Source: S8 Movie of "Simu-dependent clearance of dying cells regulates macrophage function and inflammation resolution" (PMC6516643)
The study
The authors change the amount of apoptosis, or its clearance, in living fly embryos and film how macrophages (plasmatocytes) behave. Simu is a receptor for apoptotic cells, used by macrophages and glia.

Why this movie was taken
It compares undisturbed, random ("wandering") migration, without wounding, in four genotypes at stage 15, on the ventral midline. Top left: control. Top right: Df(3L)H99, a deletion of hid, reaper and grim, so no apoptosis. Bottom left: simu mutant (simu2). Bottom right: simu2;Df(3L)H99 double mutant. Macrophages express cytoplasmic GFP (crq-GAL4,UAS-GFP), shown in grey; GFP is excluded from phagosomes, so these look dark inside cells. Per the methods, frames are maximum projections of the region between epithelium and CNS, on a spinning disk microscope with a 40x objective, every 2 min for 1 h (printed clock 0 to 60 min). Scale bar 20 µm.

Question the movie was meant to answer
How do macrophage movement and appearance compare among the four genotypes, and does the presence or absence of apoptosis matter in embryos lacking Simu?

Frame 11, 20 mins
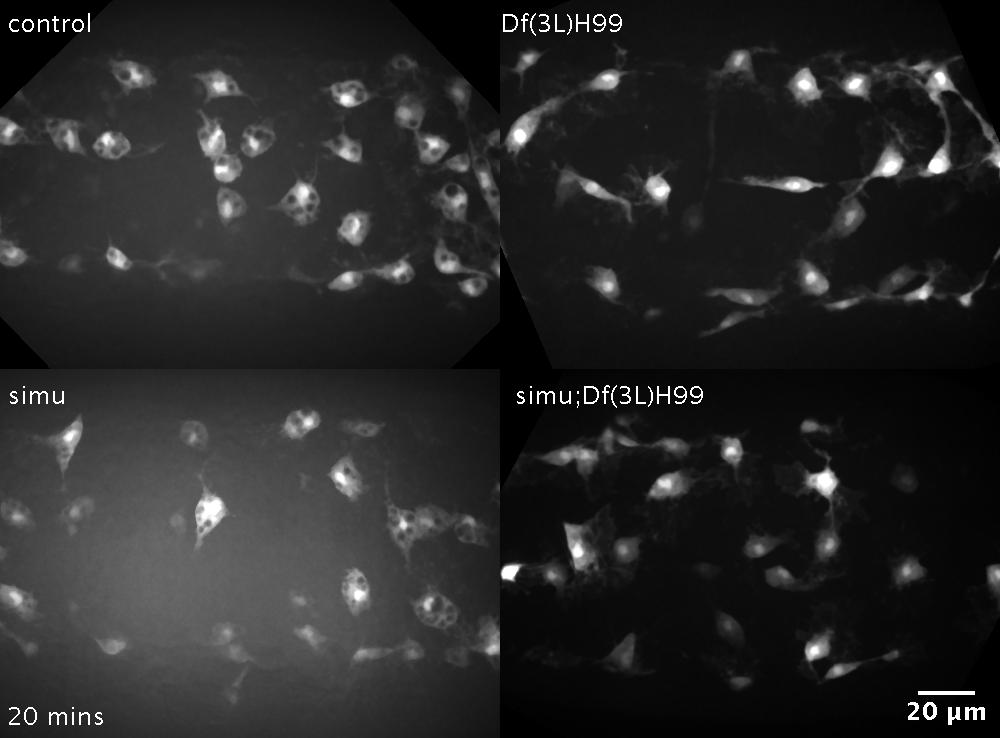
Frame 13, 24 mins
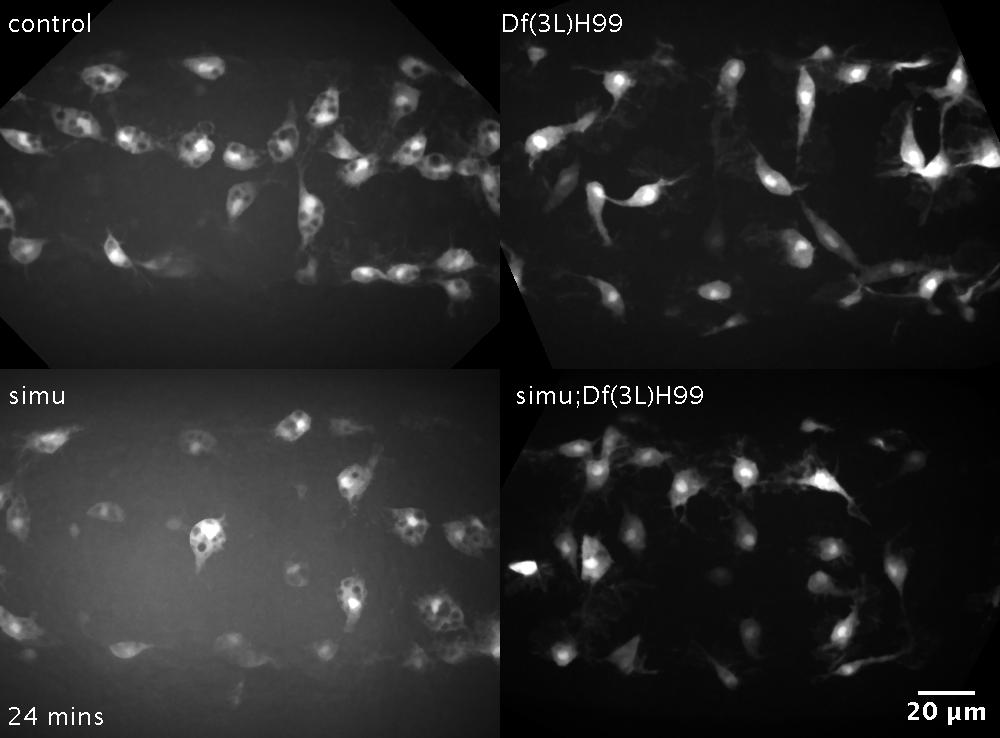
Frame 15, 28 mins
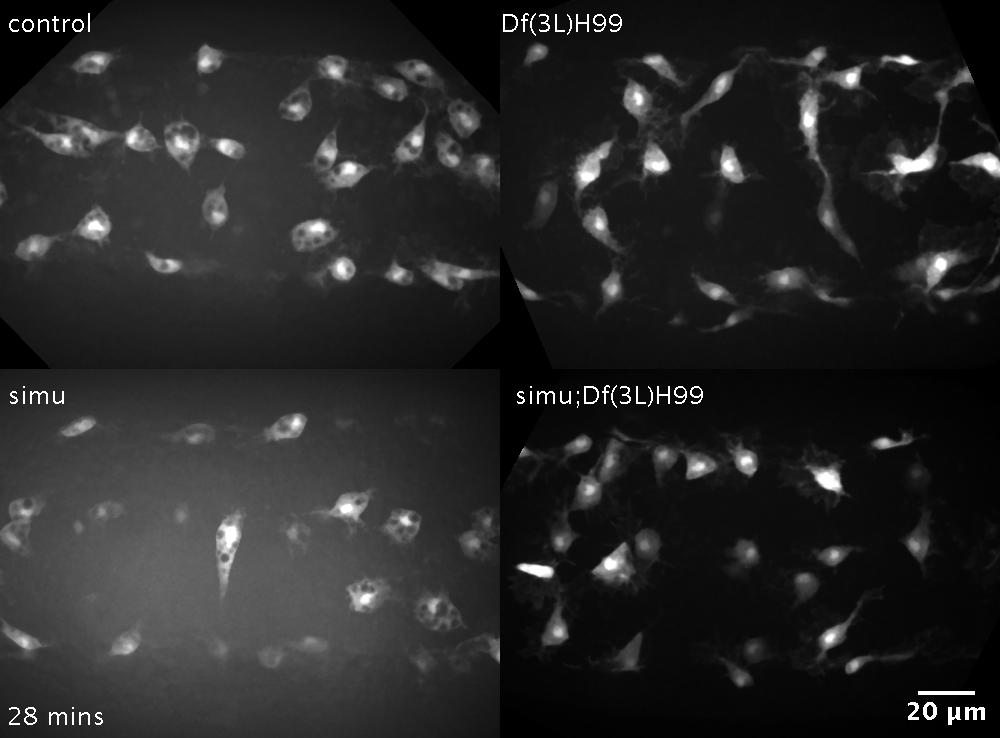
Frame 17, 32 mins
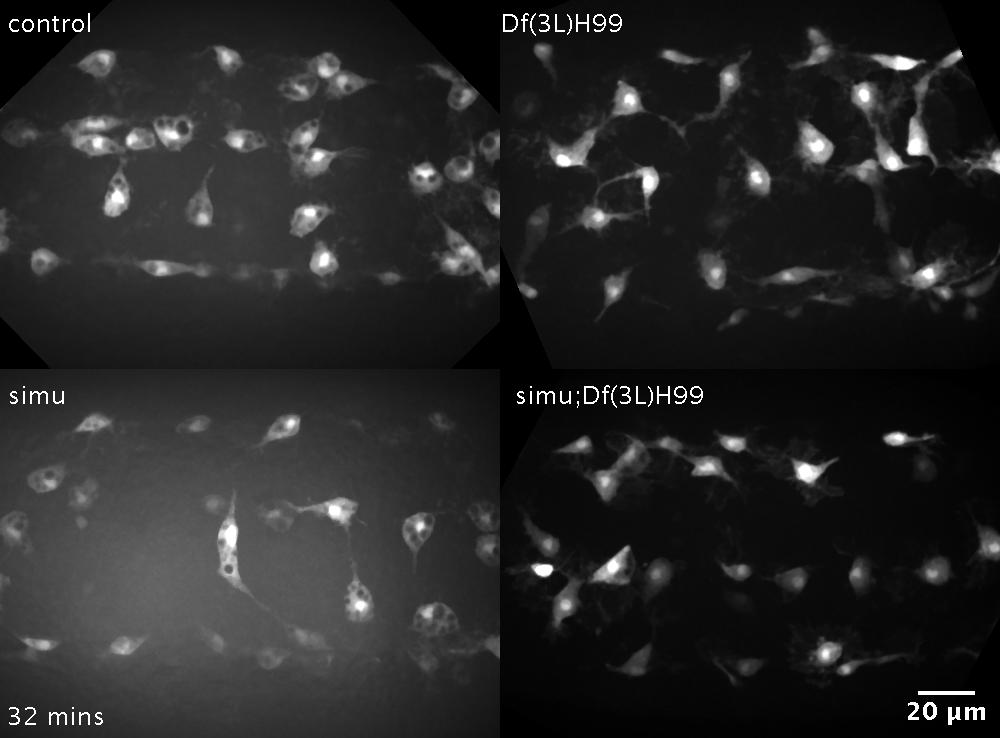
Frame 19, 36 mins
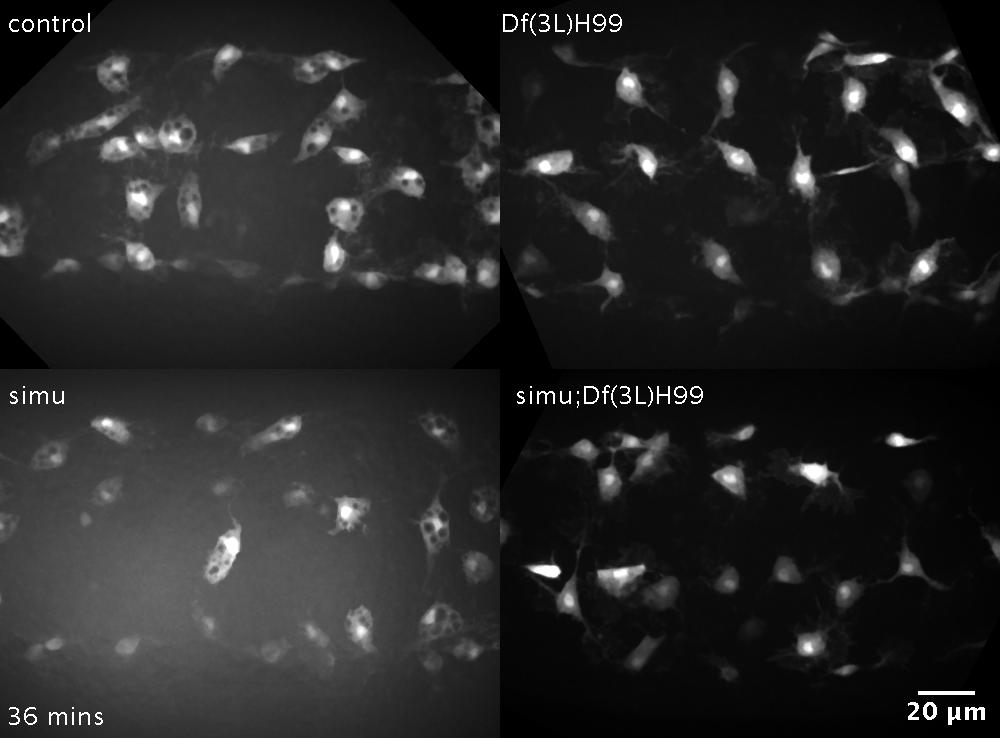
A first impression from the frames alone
Linked macrophages recoil toward each other before separating, as if one tows the other. Seen: at 24-28 min two cells line up tip to tip in a strand of roughly 60 µm, running across the body axis. By 30 min the lower body has jumped toward the upper one, off its lateral-track contacts, and by 32 min the bodies separate. Comparable approaches along a link occur at 48-50 and 58-60 min. Established: contact between these cells is known to cause repulsion. Simple repulsion does not predict bodies converging. Inference: a shared process may bear actomyosin tension, so whichever cell has weaker substrate adhesion is reeled in, and repulsion follows when the link fails. This would make contact a way to relocate cells as well as disperse them.

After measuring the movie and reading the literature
Two touching macrophages move together, then part
In one fly embryo without cell death, one pair of immune cells that touched tip to tip across a wide gap quickly closed most of the distance and then parted, which resembles a known step in how these cells collide, and the movie cannot show whether one pulled the other.

What cannot be answered comes first: whether one cell pulled the other needs force, myosin or laser-cut data at seconds resolution. This movie shows cytoplasmic GFP every 2 min. The indirect test, whether approach follows a new link, gave no clear support in this genotype.

Macrophages in fly embryos repel each other on contact. The first reader saw linked cells in the apoptosis-null panel move together before parting, and suggested towing. Of three events named, one is confirmed. Its nuclei were 52 µm apart at 22 min and 18 µm apart at 30 min. The upper cell stepped first; the lower then moved 6.3 and 14.5 µm in successive intervals, the last among the fastest 0.5% of steps. Its rear tip had come free one frame earlier. The cells were still 19 µm apart at 32 min and parted at about 34 min. The two other events, for the likeliest pairs, showed no approach at the stated times.

Does a link bring cells together? Pooled linked pairs do show somewhat more large approaches than a random-direction null. But in the apoptosis-null panel 28 of 81 pairs approached strongly just before becoming linked and 12 of 81 just after, within the null of 4-14. Selection inflates the first number. In pairs already linked, strong separations, 22 of 133, outnumber strong approaches, 16 of 133. The control panel also shows no excess after linking. One small group goes the other way: simu;H99, 5 of 20 against a null of 0-3. The mean change after onset in H99 is also slightly toward approach. One simu pair in S4 stayed joined for much of 26 min without net approach. The method misses the index pair's largest step, so it cannot exclude rare towing.

The premise that contact biology does not predict approach is wrong. Davis and colleagues showed that colliding fly macrophages accelerate forward at contact, form a myosin-bearing fibre, build tension and separate, and they proposed that tension causes the acceleration. The source paper's Fig 6 shows tracks and speeds for this experiment, not contacts.

Seen: one pair touched, approached and parted. Untested: the cause. Best reading is known contact behaviour in elongated, already converging cells (about 60%), with independent crawling the main rival (about 30%) and towing in this single pair about 10%. What is left as new is one large, unequal example.

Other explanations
1. Independent crawling of two polarised cells along a shared path, the strand playing no mechanical part: about 30%. For: the upper cell pointed down and stepped first; approaches mostly precede linkage; the lower cell went on to bright cells on its right. Against: the 7.2 µm/min step is extreme.

2. Rear release: the lower cell's tail detached and its body contracted into its own leading process, without pull by the partner. Overlaps with both readings above, so no separate probability. For: rear tip free at 28 min before the big step. Against: the tail stays long and drags.

3. Towing of the lower cell by the upper one: about 10%, this event only. For: timing in this pair; and simu;H99 pairs already linked show 5 of 20 large approaches against a null of 0-3 (few, correlated pairs). Against: no such excess in H99 (16 of 133, null 6-19), control (12 of 111, null 3-14) or simu (0 of 41, null 0-3). One simu pair in S4 stayed joined by a strand, at times very thin or interrupted, for much of 26 min: separation 120 px at start, 136 px at end, range 106-155 px, 66 px = 20 µm.

4. Drift, splice or identity swap in frames 13-16: under 5%. Identity at frames 18-19 is less secure.

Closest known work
Nearest, opened: PMC4398973 (Davis et al. 2015). Same: embryonic fly macrophages; contact, acceleration forward, linking actin-myosin fibre, raised tension by laser cutting, separation; tension proposed to cause the approach. Different: earlier dispersal, lamellae rather than long processes, shorter approach. What is left as new: one larger, unequal example in an apoptosis-null embryo, with the rear tip freed before the largest step.

PMC4509518 (commentary on Davis, opened): same tension model.
PMC8321020 (opened by keyword): direction change after fly macrophage contacts; no approach along a link seen in the passages read.
PMC7477119 (opened by keyword): cancer cells dragged by osteogenic cells through a long protrusion in culture ('migration-by-tethering'); same idea of one cell relocating another, other cells.
Stramer et al. 2010: cited by these papers, searched for, not found in the open index, not read.

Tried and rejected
- Straight-line link score with a step cap near 6 µm/min missed the index pair; not used.
- Connected-path score flags the index pair at frame 14 (44.2 µm, change -8.5 µm) but did not recover its largest step, so it under-detects such events; a weak result from it is not proof of absence.
- Pooled linked pairs: approaches over 6 µm in 12.9% of 388 H99 rows (null 6.7-11.9%), 11.6% of 378 control rows (null 5.3-10.6%), 12.8% of 94 simu;H99 rows (null 2.1-10.6%), 14.3% of 1411 S9 rows (null 8.3-11.0%). This apparent excess was rejected as evidence of towing because large approaches were commoner before scoring in the three S8 panels, equal in S9 (14.3% before and after), and because splitting by link onset left no H99 or control excess. Rows are correlated and include tracking errors.
- Reader's other two events: measured, not supported.

